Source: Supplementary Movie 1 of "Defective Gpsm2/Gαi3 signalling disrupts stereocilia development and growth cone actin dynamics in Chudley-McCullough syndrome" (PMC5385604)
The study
The authors study Gpsm2, a G-protein signalling modulator mutated in Chudley-McCullough syndrome (deafness with brain anomalies), and its partner Gαi3. They use conditional knockout (cKO) mice to test the roles of these proteins in inner ear hair cells and in young neurons.

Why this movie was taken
It belongs to the neuronal part, which looks at growth cone movement. Hippocampal neurons from newborn (P0/1) mice were cultured for 2 days on glass coated with N-cadherin and filmed live at 37 °C with a 63× oil objective. The image is differential interference contrast (DIC), with no fluorescent marker. Two sequences are shown one after the other, labelled in the frames: first a control growth cone ("Gpsm2 control"), then a Gpsm2 cKO growth cone ("Gpsm2 cKO"). Images were taken every 1 min for 30 min per recording; the movie has more frames than this, so frames may be repeated or blended. No clock or scale bar is visible in the first and last frames.

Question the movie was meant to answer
How do growth cones of control and Gpsm2 cKO neurons move over 30 min on N-cadherin, and do they differ?

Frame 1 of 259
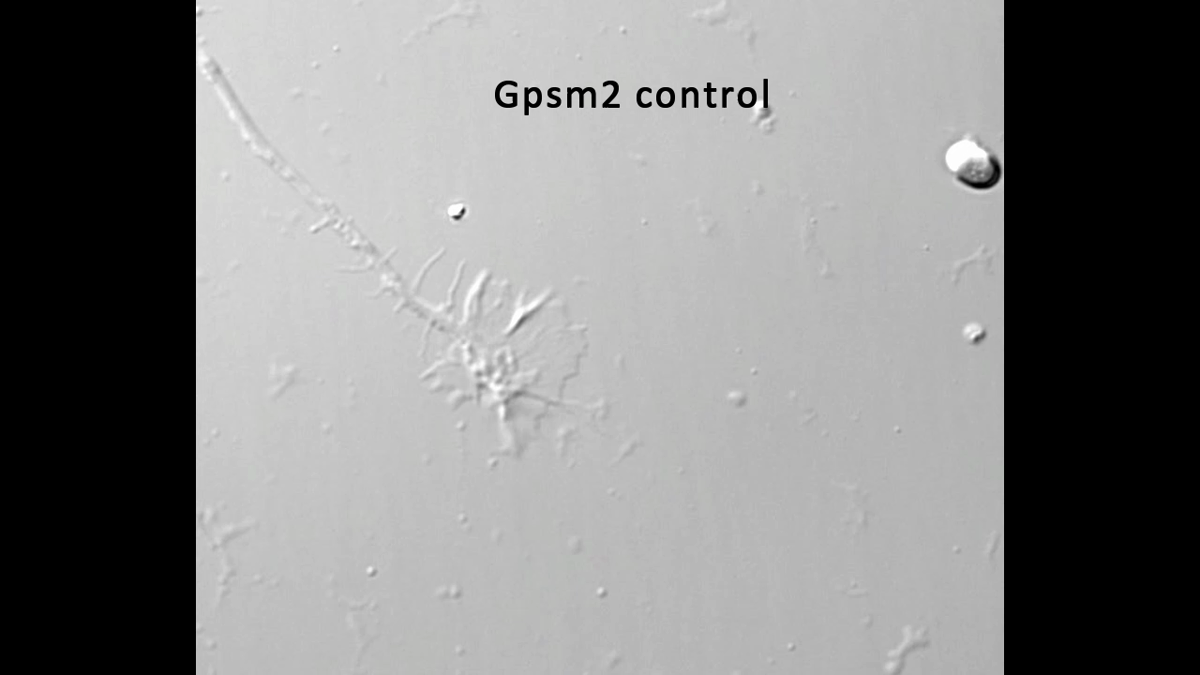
A control hippocampal neuron has pushed a neurite across the N-cadherin coat, and the growth cone at its tip is the machine that steers and extends it. In growth cones generally, actin polymerises at the leading edge while myosin pulls the network rearward. When N-cadherin receptors engage the substrate, catenins couple them to that flowing actin like a clutch, so that flow is converted into traction and the edge can advance, with microtubules and organelles following into the centre. Gpsm2 binds Gαi, and in dividing cells the pair links the cortex to microtubule motors through NuMA and dynein; the experiment asks whether losing Gpsm2 alters growth cone movement.

This control cone is spread and looks ready to explore. Its thick, granular central domain, probably packed with vesicles and organelles, sits at the end of the shaft, and a very thin lamellipodium fans out ahead with a ragged margin and radial ribs, probably actin bundles. Filopodia project from its sides, and stouter ridges near the shaft may be folded or ruffling membrane. Short filopodia along the distal shaft suggest that the membrane behind the cone has not fully consolidated. No other cell touches the cone, so the coated substrate is its main visible adhesive partner. One frame cannot show whether it is advancing, pausing or retracting.

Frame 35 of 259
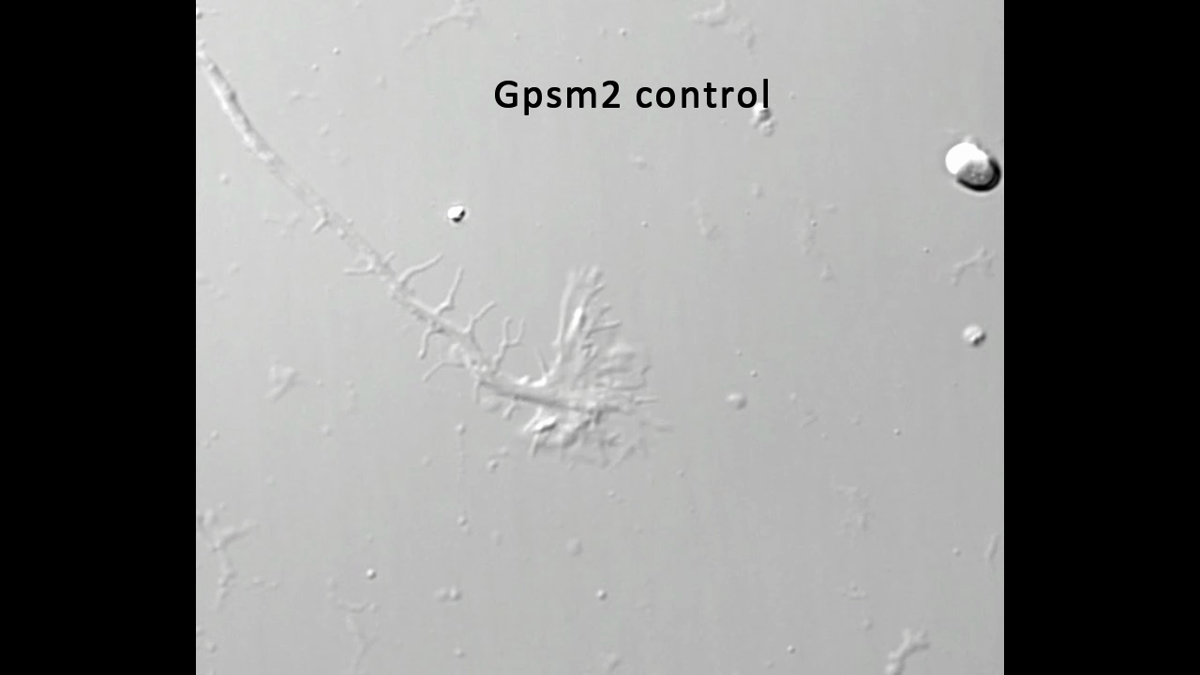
The control cone is advancing by converting its own territory into new neurite. The thick central domain moves into ground the thin lamellipodium had covered, and its granular knot draws out into a straight, smooth rod, probably as microtubules bundle and organelles follow. The new segment bends away from the older shaft's line, so the cone has also turned slightly.

The leading edge does not creep forward evenly. It spreads as a broad, flat veil, then breaks into thick ridges and folds that come and go, and by the end one flank has thrown out a tall, ribbed lobe. This fits fast actin assembly competing with rearward flow, with ridges probably forming where membrane lifts or poorly anchored actin is swept back.

Behind the cone, forked side processes stay fixed to the substrate as the cone moves past. The shaft filopodia I read as incomplete consolidation are probably, at least in part, such adherent remnants of the cone's former margin.

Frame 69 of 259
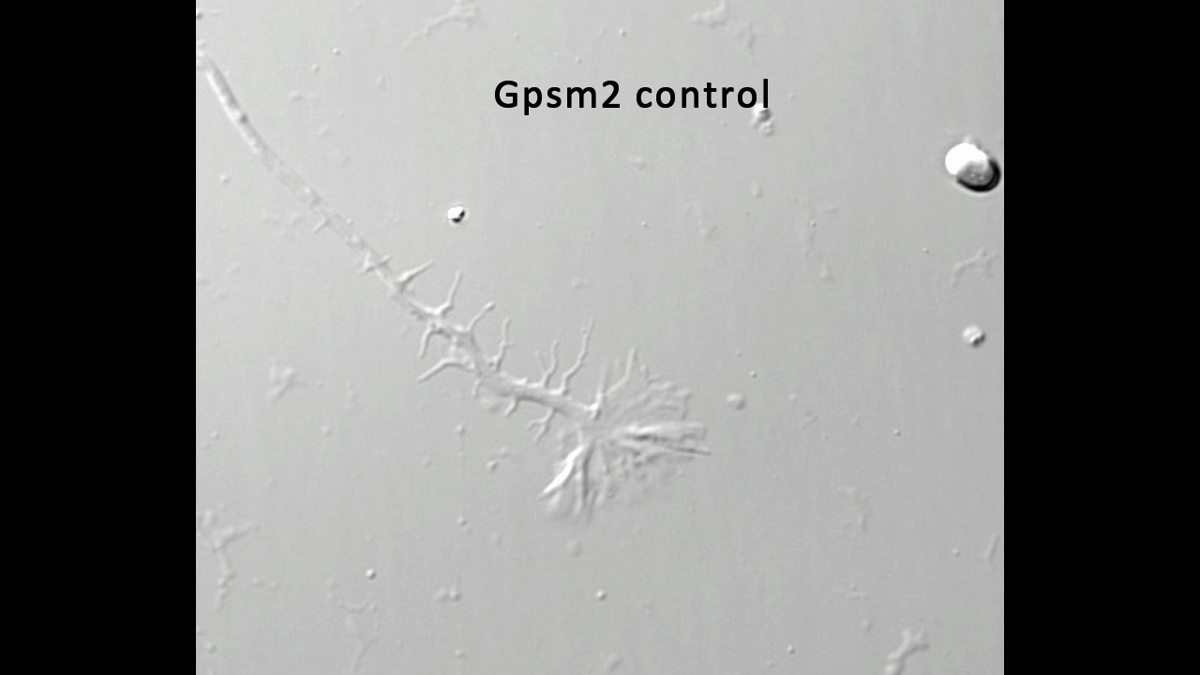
The control cone keeps building neurite, this time mainly by clearing membrane from its rear while new veil spreads ahead. The tall flank lobe did not set the path: it collapsed into a thick ridge, spread again, folded once more and was largely lost from the rear. Veil persists ahead and gains ground on the opposite flank, so the cone's territory shifts forward and toward that side. The end of the rod moves little, so microtubules and organelles have probably yet to follow the margin.

The shaft side processes now have a visible origin. As veil withdraws from beside the rod, its ribs remain as slender filopodia, probably actin bundles held by N-cadherin adhesions, which supports the adherent-remnant reading.

Ridges repeatedly rise and flatten within about a minute or two, if playback is even, suggesting local contraction or lifting of the actin network. Rapid local collapse therefore coexists with net advance in this control cone, a useful baseline for the mutant.

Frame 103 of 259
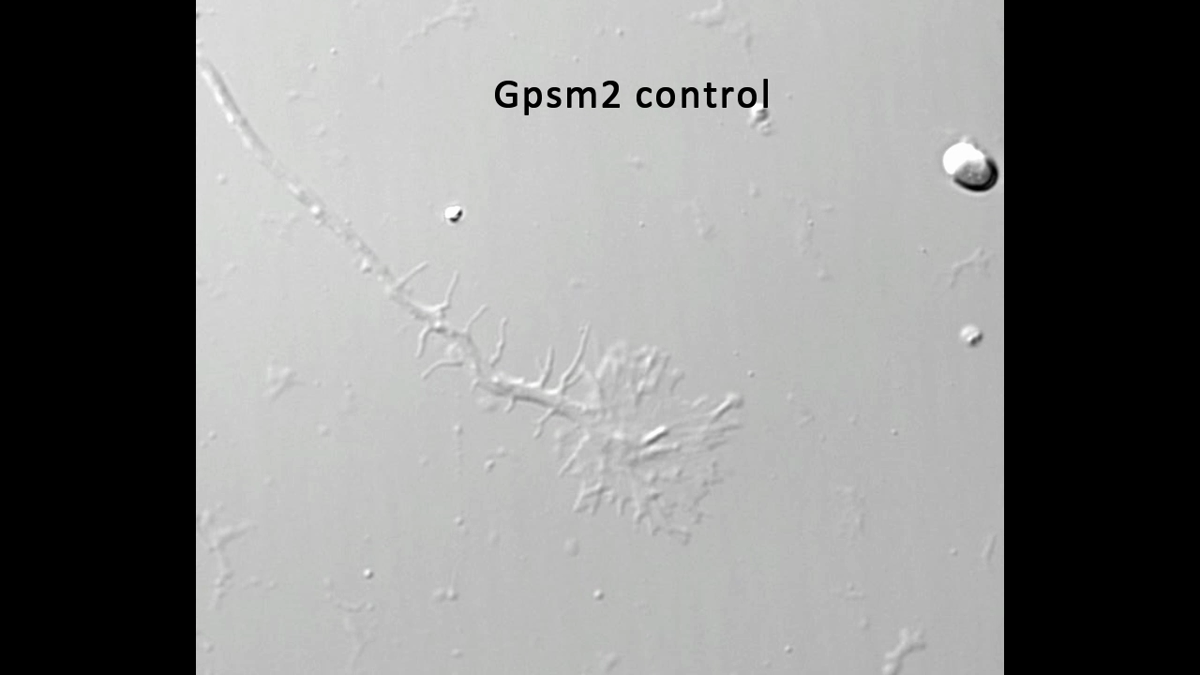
The control cone moves its leading edge forward in two pushes, then rebuilds its flanks into a broad fan. In the first push the cone narrows and folds around a thick central ridge aligned with the shaft, and the front reaches ahead along that line. In the second, about three to four minutes later, flat veil spreads beyond this on the front and on one flank, adding at least as much ground as the fold did. Between and after the pushes the flanks take turns: veil spreads on one side while the other folds into a thick ridge, until both are flat and finely fringed. This suggests that actin assembly and contraction are controlled locally, with assembly or adhesion now outpacing rearward pull around most of the margin.

The granular centre now lies slightly ahead of where the rod ended, so organelles and microtubules have probably begun to follow, but veil spreads beside the rod's tip and little new shaft has consolidated.

A straight rib left by the collapsed rear flank stays in place until new veil spreads back around it, so adherent remnants can probably guide re-spreading. Farther back, several short side processes have shrunk, consistent with shaft consolidation.

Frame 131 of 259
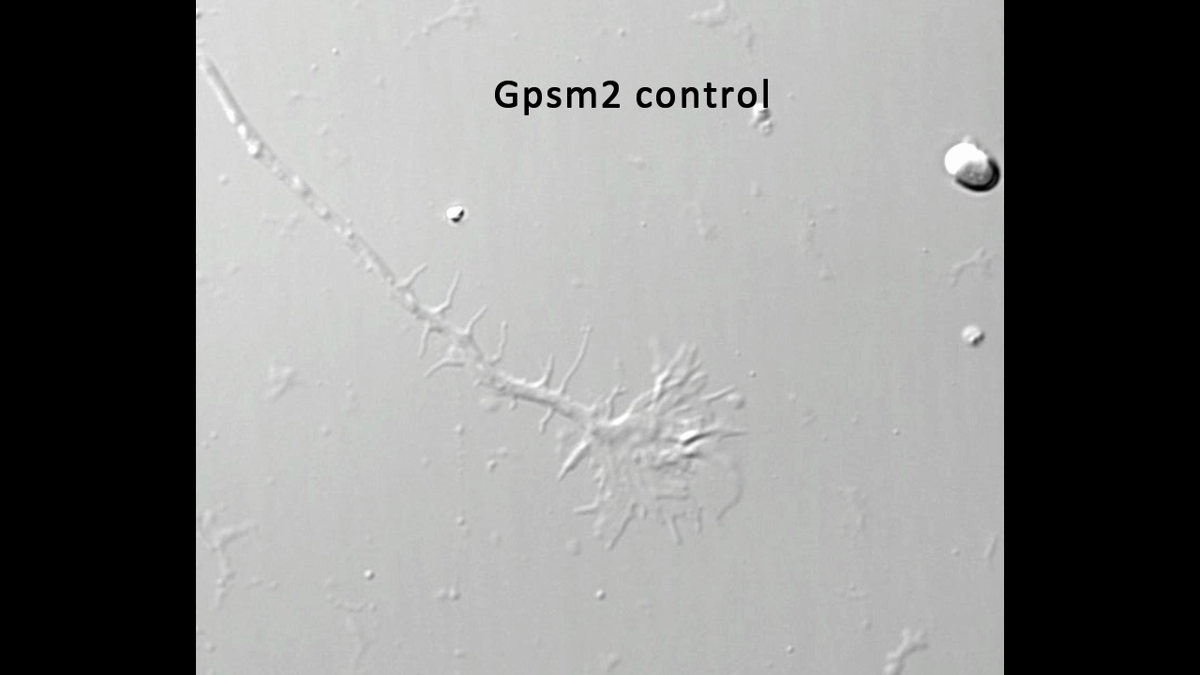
The control cone spends this interval catching up: its front gains little net ground while neurite consolidates behind it. Both rear flanks fold and thin, one soon after the other, so the rod's tip is now bare of veil at a narrow neck and reaches modestly farther into the old cone territory. This supports the earlier guess that microtubules and organelles would follow the margin, although DIC does not resolve microtubules.

The flanks still cycle. One collapses into a ridge along its edge, spreads again, then refolds with its veil farther forward, leaving a short new filopodium beside the neck. The opposite rear flank folds into a ridge that shrinks, throws out a long curved rib a minute later, and ends as a stub, probably as contraction outpaces adhesion there. The front itself changes too: it gathers for a time into ribs and thick ridges, and a smooth, rounded veil is back at one part of it by the end, so assembly has not stopped.

The longer shaft filopodia barely move, consistent with stable adhesion, while granules redistribute along the shaft, probably by motor transport. The control thus grows by alternating protrusion and consolidation.

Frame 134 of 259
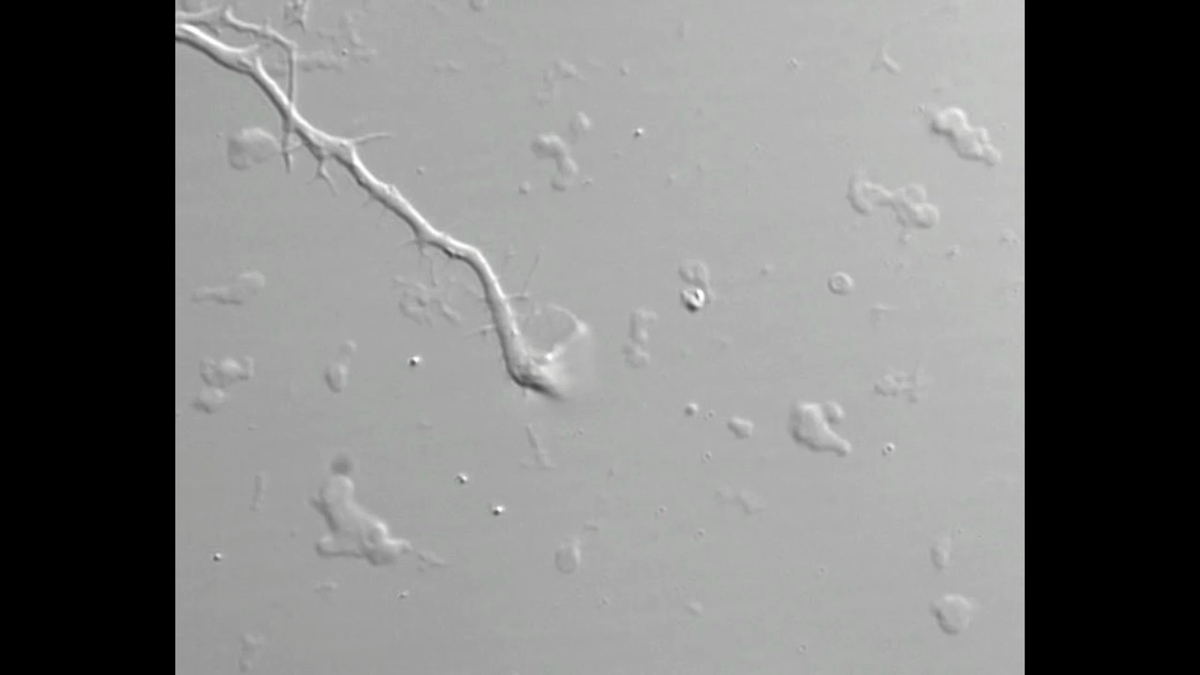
The movie now moves to a different neuron, so the differences from the last note are between two cells, not a transformation of the control cone. No genotype label is visible yet, but by the stated order this should be the Gpsm2 cKO.

This neuron's growth cone has much less of its membrane spread on the N-cadherin coat. The thick, smooth shaft runs almost to the tip and ends in a compact granular swelling, with one small veil on a single flank bounded by a curved rib. The blurred membrane at the tip is probably lifted off the glass as a ruffle, so weak adhesion or strong rearward pull could explain the small footprint, as could a passing collapse like those on the control's flanks. Only sparse, fine filopodia line the distal shaft, while another thin process crosses it farther back.

A single frame cannot show motility, and one cell cannot establish a Gpsm2 effect.

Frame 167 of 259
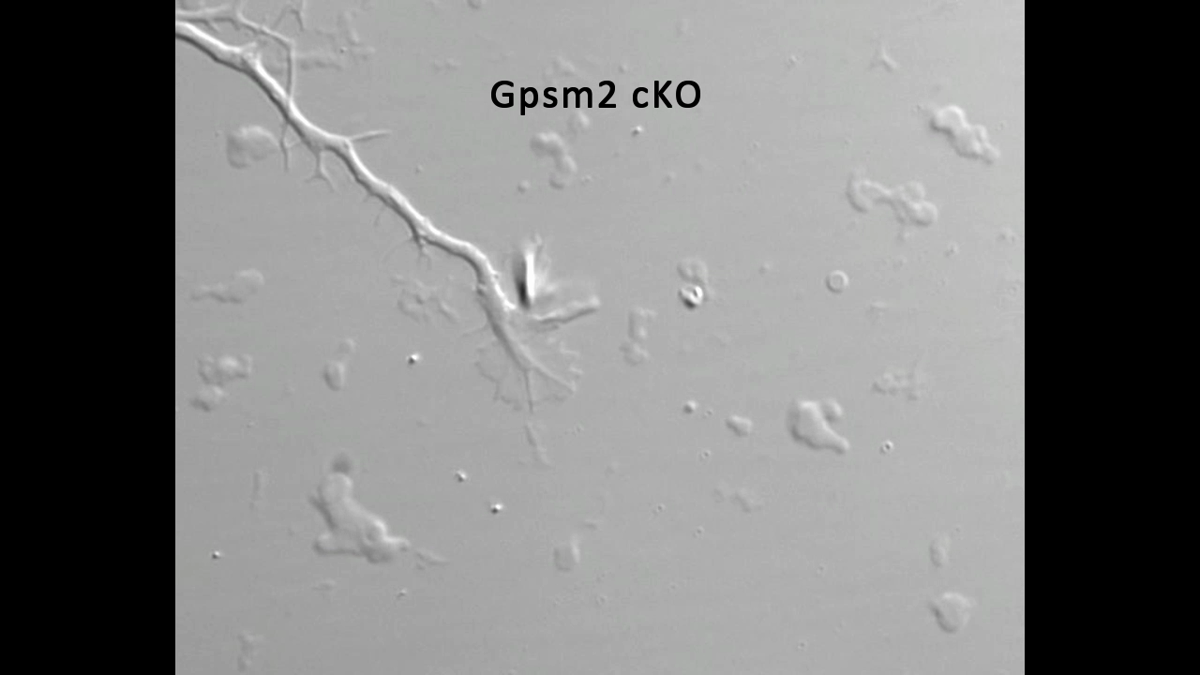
The Gpsm2 cKO cone is highly motile but gains no clear ground, spending its activity on cycles of spreading and folding. The compact footprint in the last note was a transient state: the cone throws out two flank lobes, then opens into a broad, ribbed veil on both sides of the shaft. Actin assembly and attachment to N-cadherin therefore still work in this cell without Gpsm2.

The veil then narrows on one side while the other gathers into radial ridges. By the end that flank has collapsed into a steep upright fold and a thick rib, probably because contraction and rearward flow outpaced adhesion there, while flat veil persists at the front.

The thick granular core draws back early as the veil spreads, and only a thinner core later reaches forward again, so little neurite consolidates. The control also folded locally, yet it advanced; this cell's pause could reflect Gpsm2 loss or ordinary variation between cones.

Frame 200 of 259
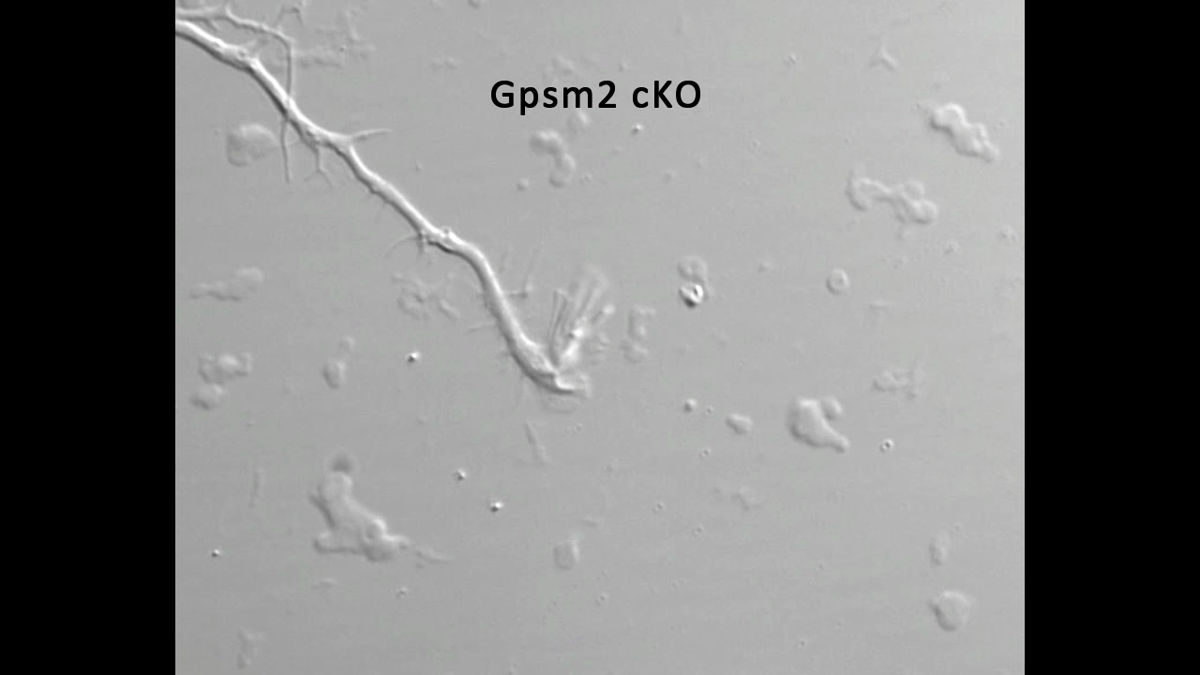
The Gpsm2 cKO neuron now builds neurite, so the pause in the last note was temporary. The thick core fills out and pushes into ground the cone's veil had covered, leaving a smooth rod that bends at its tip toward the flank that had folded. Microtubules and organelles have probably followed into that territory. The outer margin gains little net ground, so this is mostly consolidation, as in the control's catch-up phase.

The margin keeps cycling. The upright fold reopens into a broad, flat veil as the front gathers into thick ridges, then the front re-spreads. Both rear flanks next withdraw to sparse filopodia while the tip bunches into ridges, and the cone ends with a ribbed, partly raised flank and only a small veil ahead. Local contraction has probably outpaced adhesion again.

Without Gpsm2, this cell can thus still re-spread, consolidate and turn. Any defect may lie in the balance or persistence of these steps, which one cone cannot establish.

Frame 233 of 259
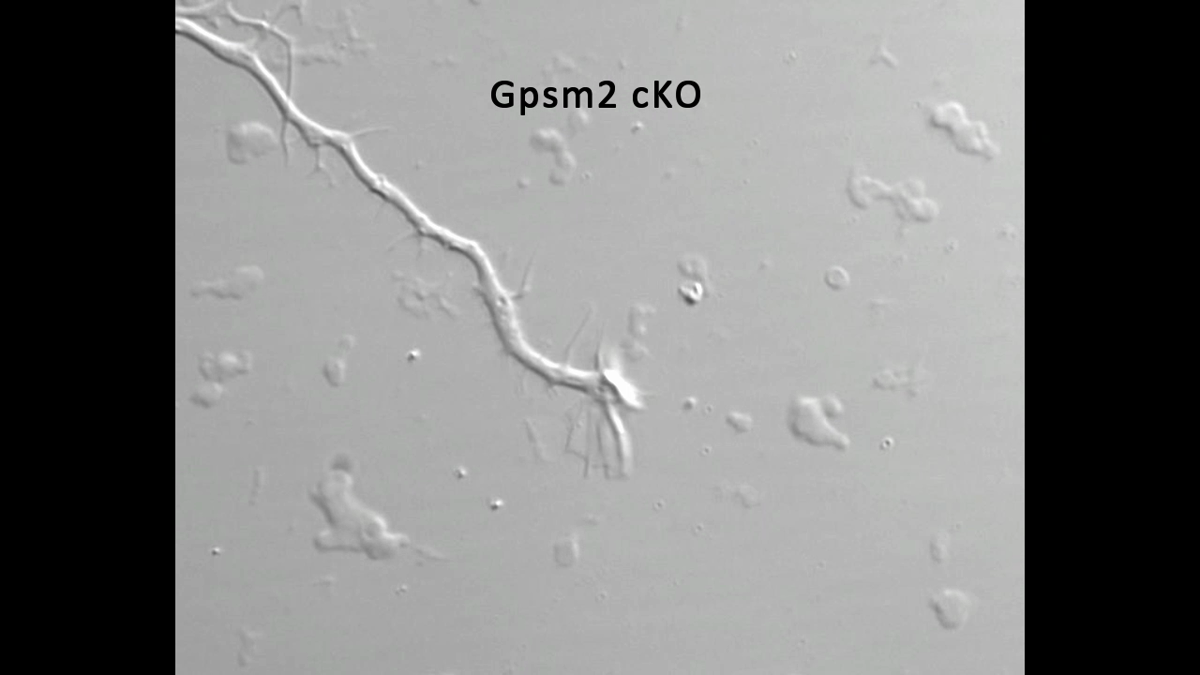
The Gpsm2 cKO neuron now gains ground as well as consolidating, even though its cone repeatedly loses much of its spread membrane. The smooth rod reaches well beyond its previous bent tip and completes the turn, so microtubules and organelles have probably advanced into ground the veil had already explored. The outer margin also ends well ahead of its earlier limit, so the near-standstill of the first quarter hour is over.

The cone first opens into a wide ribbed fan, which carries the margin forward and soon bunches into ridges; about a third of the outlined cone and distal shaft is lost within a minute, part of it probably lifted out of focus. It spreads again, with folding concentrated on one flank and then shifting to the other, and a smooth, rounded veil forms around the advancing core. That veil is then lost as the front gathers into a thick, probably raised knot, leaving ribs on one side and a fine straight filopodium beside the new neck, probably held by adhesion.

Actin assembly thus remains vigorous, but contraction or rearward flow probably overcomes adhesion across much of the margin at once. The control more often kept a front veil while its flanks folded, hinting that veil persistence differs here, although one cone per genotype cannot establish that.

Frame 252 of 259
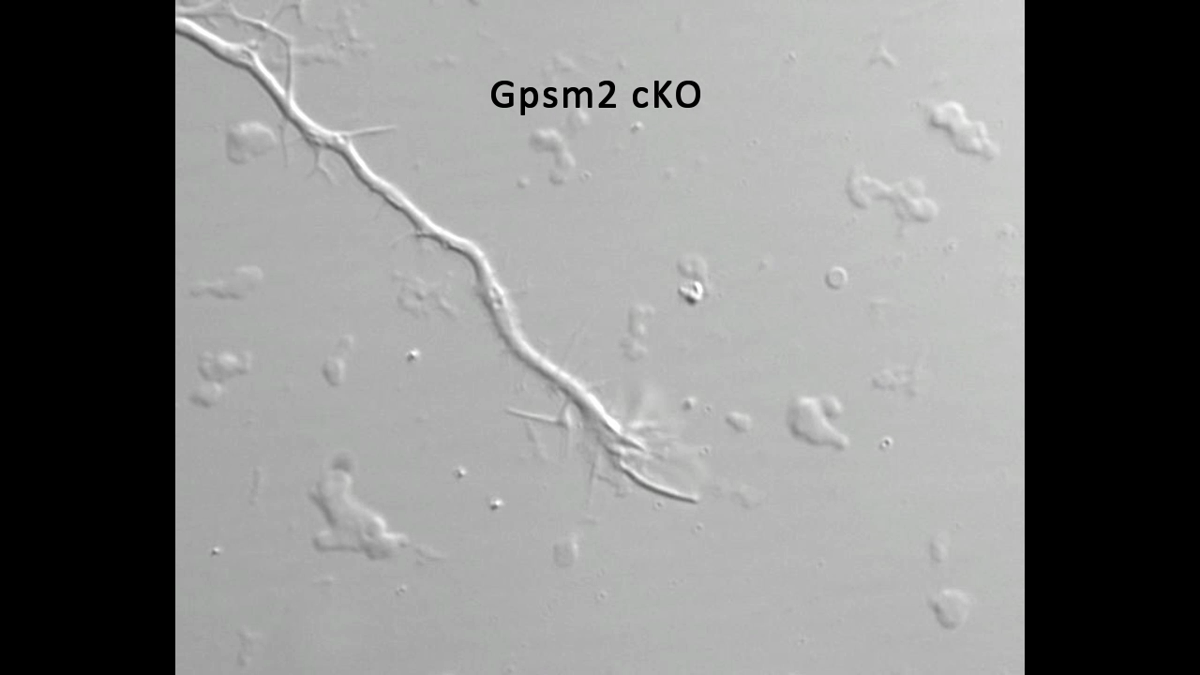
The Gpsm2 cKO neuron now advances clearly and redirects its growth. The raised knot gives way to a flat, rounded veil ahead, while the rear flank rises as a ruffle out of the focal plane. The bent end of the rod draws back as the veil spreads, and the core briefly forks, one arm toward each territory. The front arm prevails: thick ribs fan out ahead, and a nearly straight rod follows along the older shaft's line. The turn I called complete was therefore reversible.

Veil adhering ahead probably supplied the traction, with microtubules and organelles stabilising that arm, although traction from the flank may also have helped swing the tip. The losing flank shrinks to a straight, forked side process, probably held by adhesion as in the control.

The cone ends with a long curved rib bordering thin veil and a lifted opposite flank. Without Gpsm2, this cell can still gain ground as well as consolidate, so weak net advance is not a fixed feature.

